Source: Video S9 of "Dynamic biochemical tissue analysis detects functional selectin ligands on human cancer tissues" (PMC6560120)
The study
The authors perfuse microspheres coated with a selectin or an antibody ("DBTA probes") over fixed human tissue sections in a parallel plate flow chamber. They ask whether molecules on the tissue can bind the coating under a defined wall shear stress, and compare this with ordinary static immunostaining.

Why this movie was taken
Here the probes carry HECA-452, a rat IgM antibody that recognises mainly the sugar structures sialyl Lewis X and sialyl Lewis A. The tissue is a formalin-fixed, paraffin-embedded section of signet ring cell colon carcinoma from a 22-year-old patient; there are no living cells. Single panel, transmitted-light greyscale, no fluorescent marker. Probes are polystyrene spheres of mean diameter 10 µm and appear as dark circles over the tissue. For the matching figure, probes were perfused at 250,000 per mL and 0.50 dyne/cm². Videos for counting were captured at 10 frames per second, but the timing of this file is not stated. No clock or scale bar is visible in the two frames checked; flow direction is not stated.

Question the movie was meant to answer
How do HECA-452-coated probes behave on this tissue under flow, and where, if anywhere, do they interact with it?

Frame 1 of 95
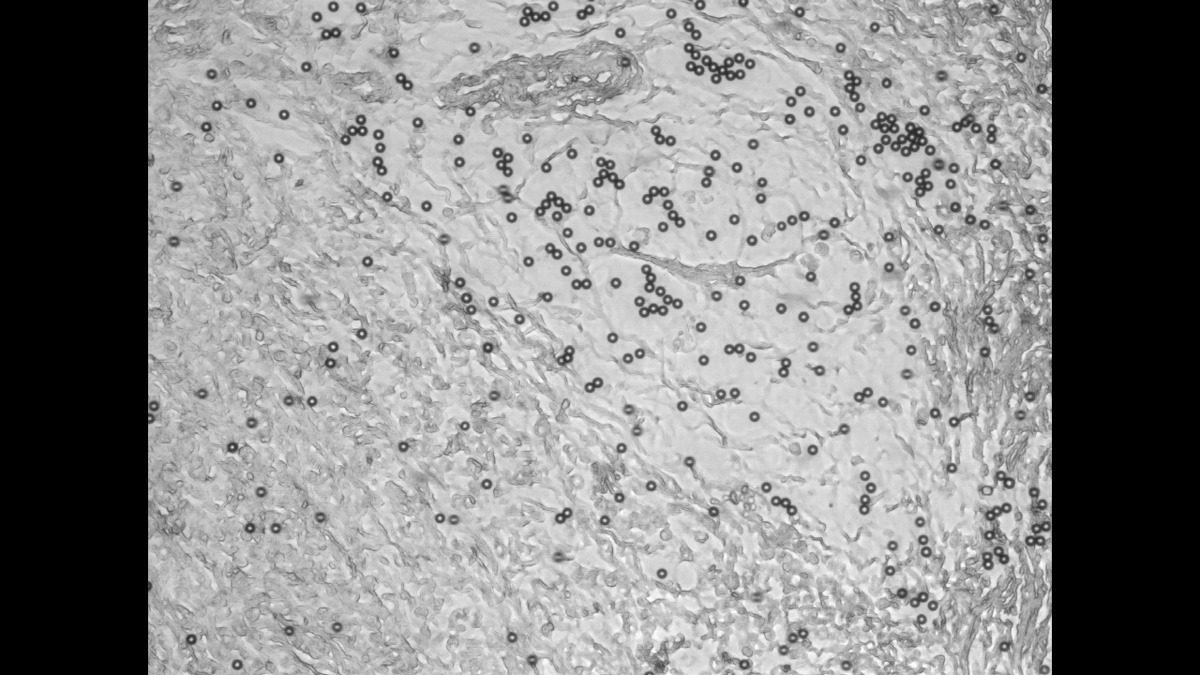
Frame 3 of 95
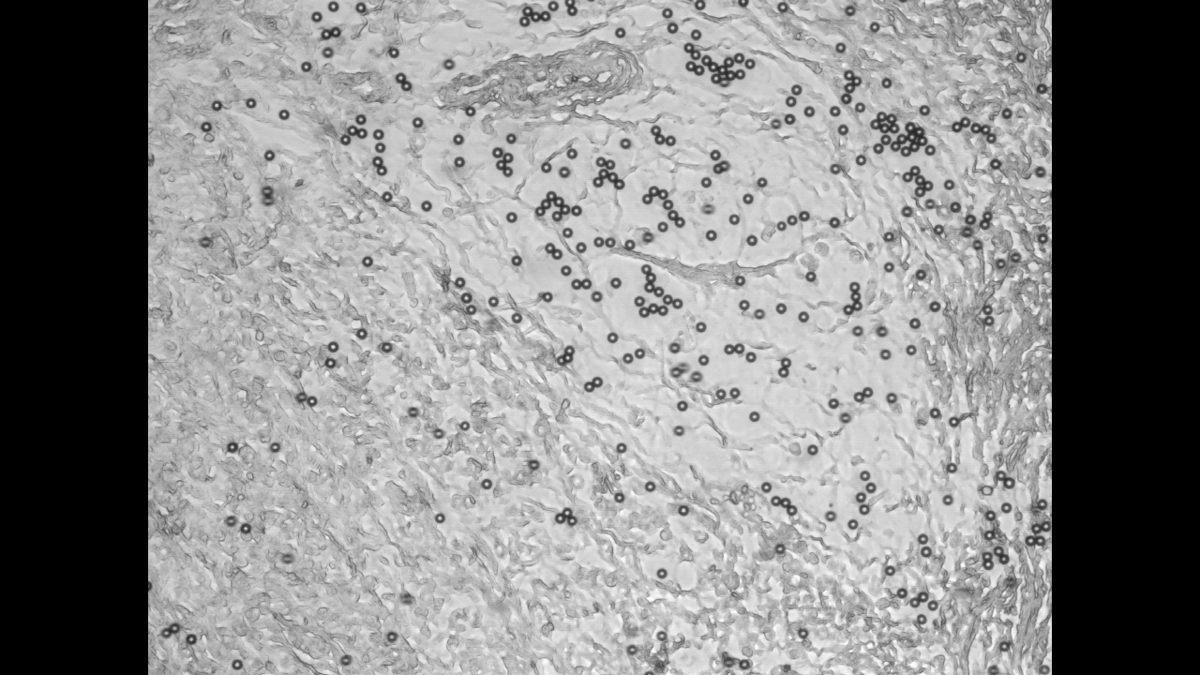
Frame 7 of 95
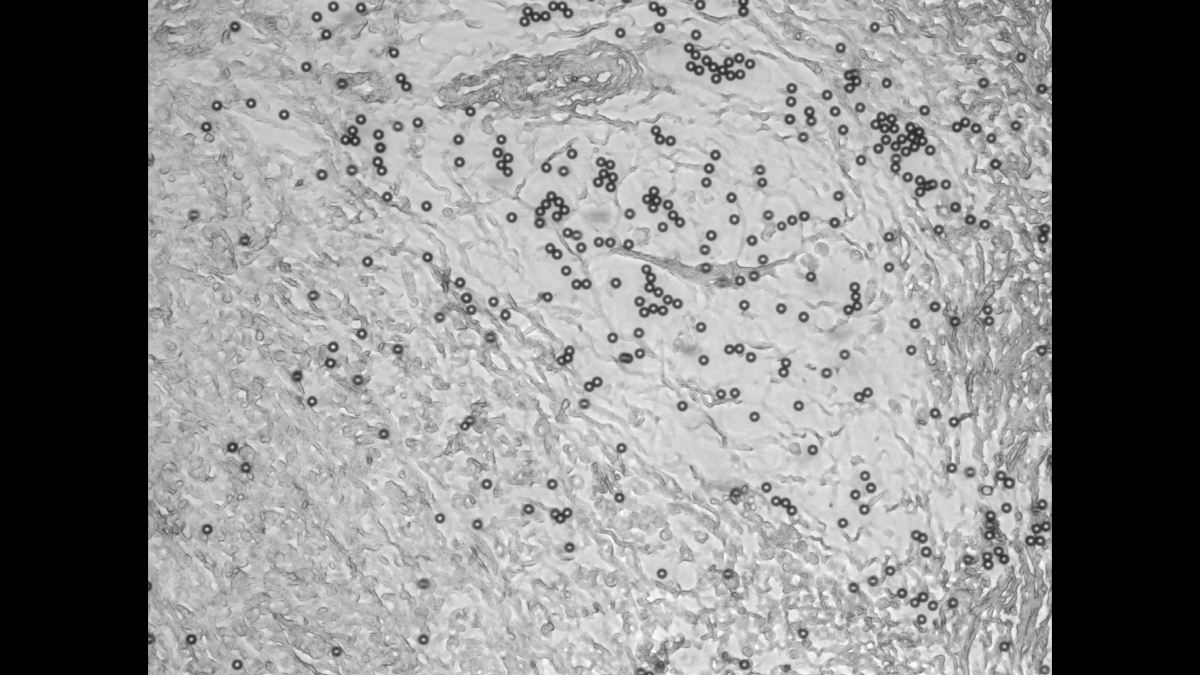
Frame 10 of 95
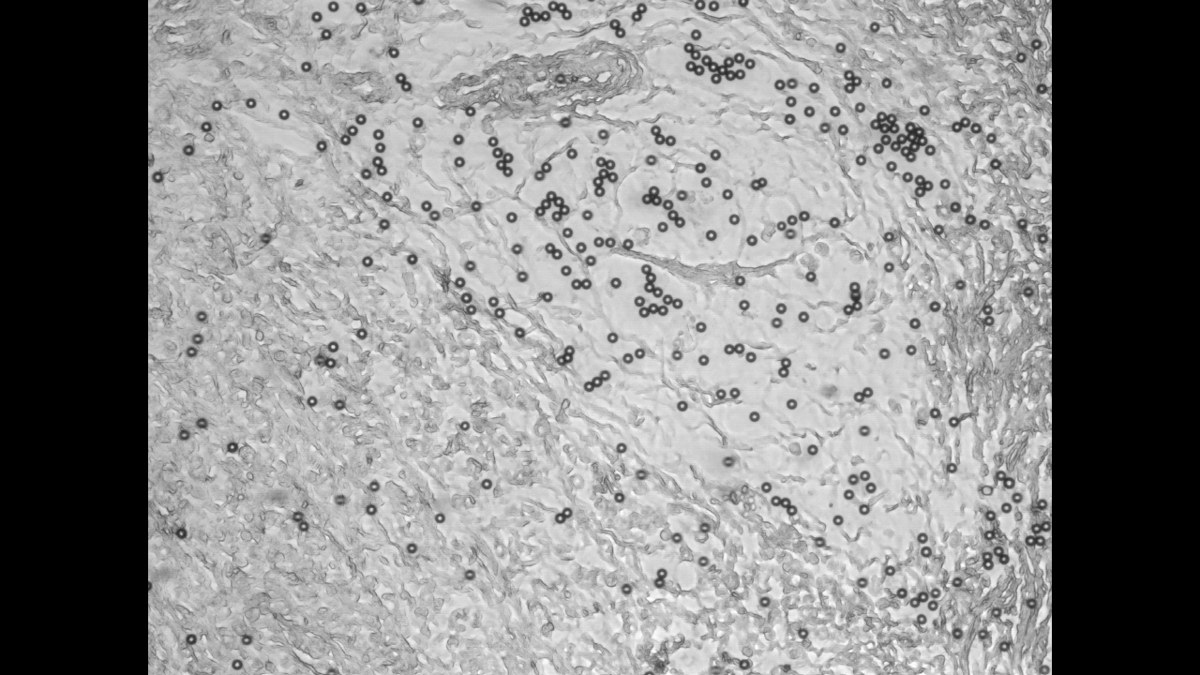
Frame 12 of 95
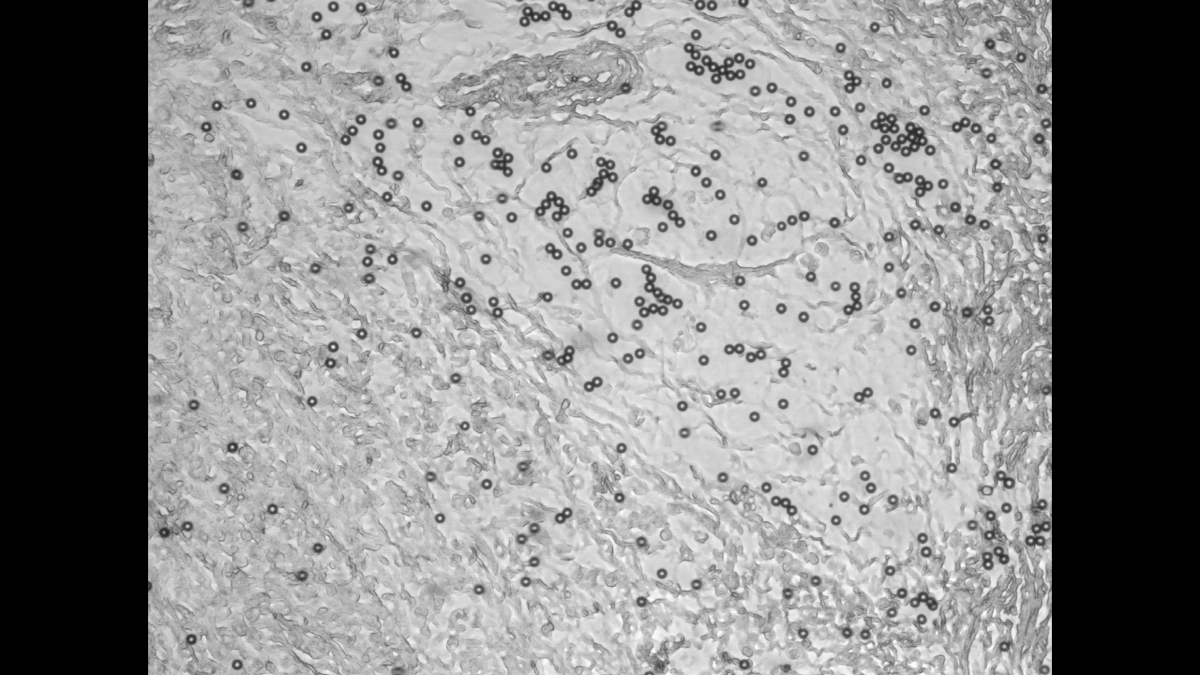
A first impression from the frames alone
The cell-poor matrix, rather than the densely cellular tissue, is the main retaining surface for HECA-452 probes. Most clusters stay fixed in the pale region from first to last frame, while most probes cross the cellular tissue and only scattered ones are held there. Earlier notes on the study's companion movies report that human-IgG probes leave the pale region nearly bare but hold about as many on the cellular tissue. This suggests specific grip on the matrix and mostly background grip on the cells. If the matrix is secreted mucin, tumour product outside cells could act as a reservoir or decoy for selectin-type receptors. The mucin identity is inferred from unstained morphology; oedematous or myxoid connective tissue is also possible.

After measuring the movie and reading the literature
Antibody beads catch mostly on pale tumour matrix
On one colon tumour section, beads carrying an antibody against cancer-associated sugars were held about seven times more densely on a pale, cell-poor zone than on the cell-packed tissue to its left, although equally many beads passed over both; why they prefer the pale zone was not tested.

The tests that would settle the cause are missing: no mapped rat-IgM beads, no sialidase with HECA-452 beads and no mucin stain exist for this field. What follows is a distribution, not a mechanism.

In the 22-year-old's section, 102 of 223 held beads (46%) sit in the pale, cell-poor zone and 20 in the larger cellular tissue to its left. Held density is 7.0 against 0.95 per 10^4 px. Equal numbers of moving beads pass over both (0.93 and 0.93) at the same speed, and pale tissue catches about eight times more of them (2.5 against 0.3 new arrests per 100 moving detections). Counting clumps once leaves five-fold. So supply, drag and clumping do not explain the contrast.

Two counts limit the first reader's claim. Dense tissue at the upstream right edge holds 4.1, so some dense tissue also retains beads. And 72 beads lie in ground I could not assign, so pale matrix is the richest single zone, not the holder of most beads.

P-selectin beads on the same field hold 6.7-7.0 on pale and 5.3-5.5 on left cellular tissue, only a weak pale preference. The cellular surface can therefore be reached and can hold a bead. The second HECA-452 movie, from a 48-year-old, points the same way: 0.7-1.8 in three pale pools against 0.02 on packed cells, but on about 13 beads and with somewhat unequal supply.

The first reader's IgG control is insecure. The supplement labels S2 and S3 in opposite ways, and the movie taken as IgG holds about 49 beads although plotted IgG is near zero. It may be P-selectin with EDTA. Rat IgM, the right isotype, is plotted near zero, which favours specificity without mapping it.

The paper says HECA-452 beads did not bind everywhere P-selectin beads bound, nor everywhere HECA-452 stained, and Fig 4b shows this pattern. It does not say where they do bind. By eye, Fig 4 gives a direction: stain is bright among cells, dimmer but present in the 22-year-old's pale zone, and beads favour pale ground. The group's earlier L-selectin study reported the same kind of mismatch. New here are the regional counts and their direction.

My best account is that pale material presents epitope that a moving bead can use, while much cell epitope is buried or poorly placed. That is inference. The pale material may be mucin or swollen stroma; surface texture, plain IgM stickiness and residue on a reused section are not excluded. The decoy idea is untested.

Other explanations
(1) Depletion or flow shadow: not supported; moving density 0.93 against 0.93, and upstream dense tissue holds many. (2) Bead-on-bead clumping: adds to the count, but the clump contrast is still 5-fold. (3) Surface smoothness or softness favouring pale for any bead: about 15%; P-selectin shows only 1.3-fold and the two controls no pale excess, but neither is an IgM bead. (4) Non-specific IgM stickiness of pale material: about 10%; rat-IgM field totals are near zero but unmapped. (5) Residue from earlier probes on a reused section, which Methods permit: about 5%; run order not given. (6) Region-biased detection: unlikely; moving and P-selectin beads are found on cellular tissue at normal density. Remainder, about 5%: other causes.

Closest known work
Nearest, opened: PMC6560120 (source; same data) states the regional mismatch in general terms. PMC5345883 (opened by passages), same group: L-selectin beads on colon cancer incl. signet ring roll in regions that only partly match HECA-452 stain, with a patchy map. What is left as new: region-by-region counts for HECA-452 beads with equal supply shown, and the direction of the mismatch (towards pale cell-poor material) in these two movies. Not opened: Kim et al. 1999, seen only as a reference of PMC5345883 (selectin ligands on colon carcinoma mucins). PMC3285093 (search opening only): CA19-9 stain in mucinous material of a gastric tumour, no flow. PMC5930952 (search opening only): antibody binding does not define E-selectin ligands.

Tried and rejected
Not supported when tested: depletion, slower flow over pale, clumping alone, drift, detection bias. First 17-px template missed clustered beads, replaced by a masked ring, which still misses some. Automatic texture contours were uneven, so polygons were drawn by hand. Automatic registration of S1 failed (match 0.1), so the a check figures for S1 are not used; three hand or template shifts gave similar answers. Six searches showed no title or opening assigning HECA-452 bead capture to tumour mucin pools. Not done: counting Fig 4a stain against bead positions, and the two other Fig 4b tissues.

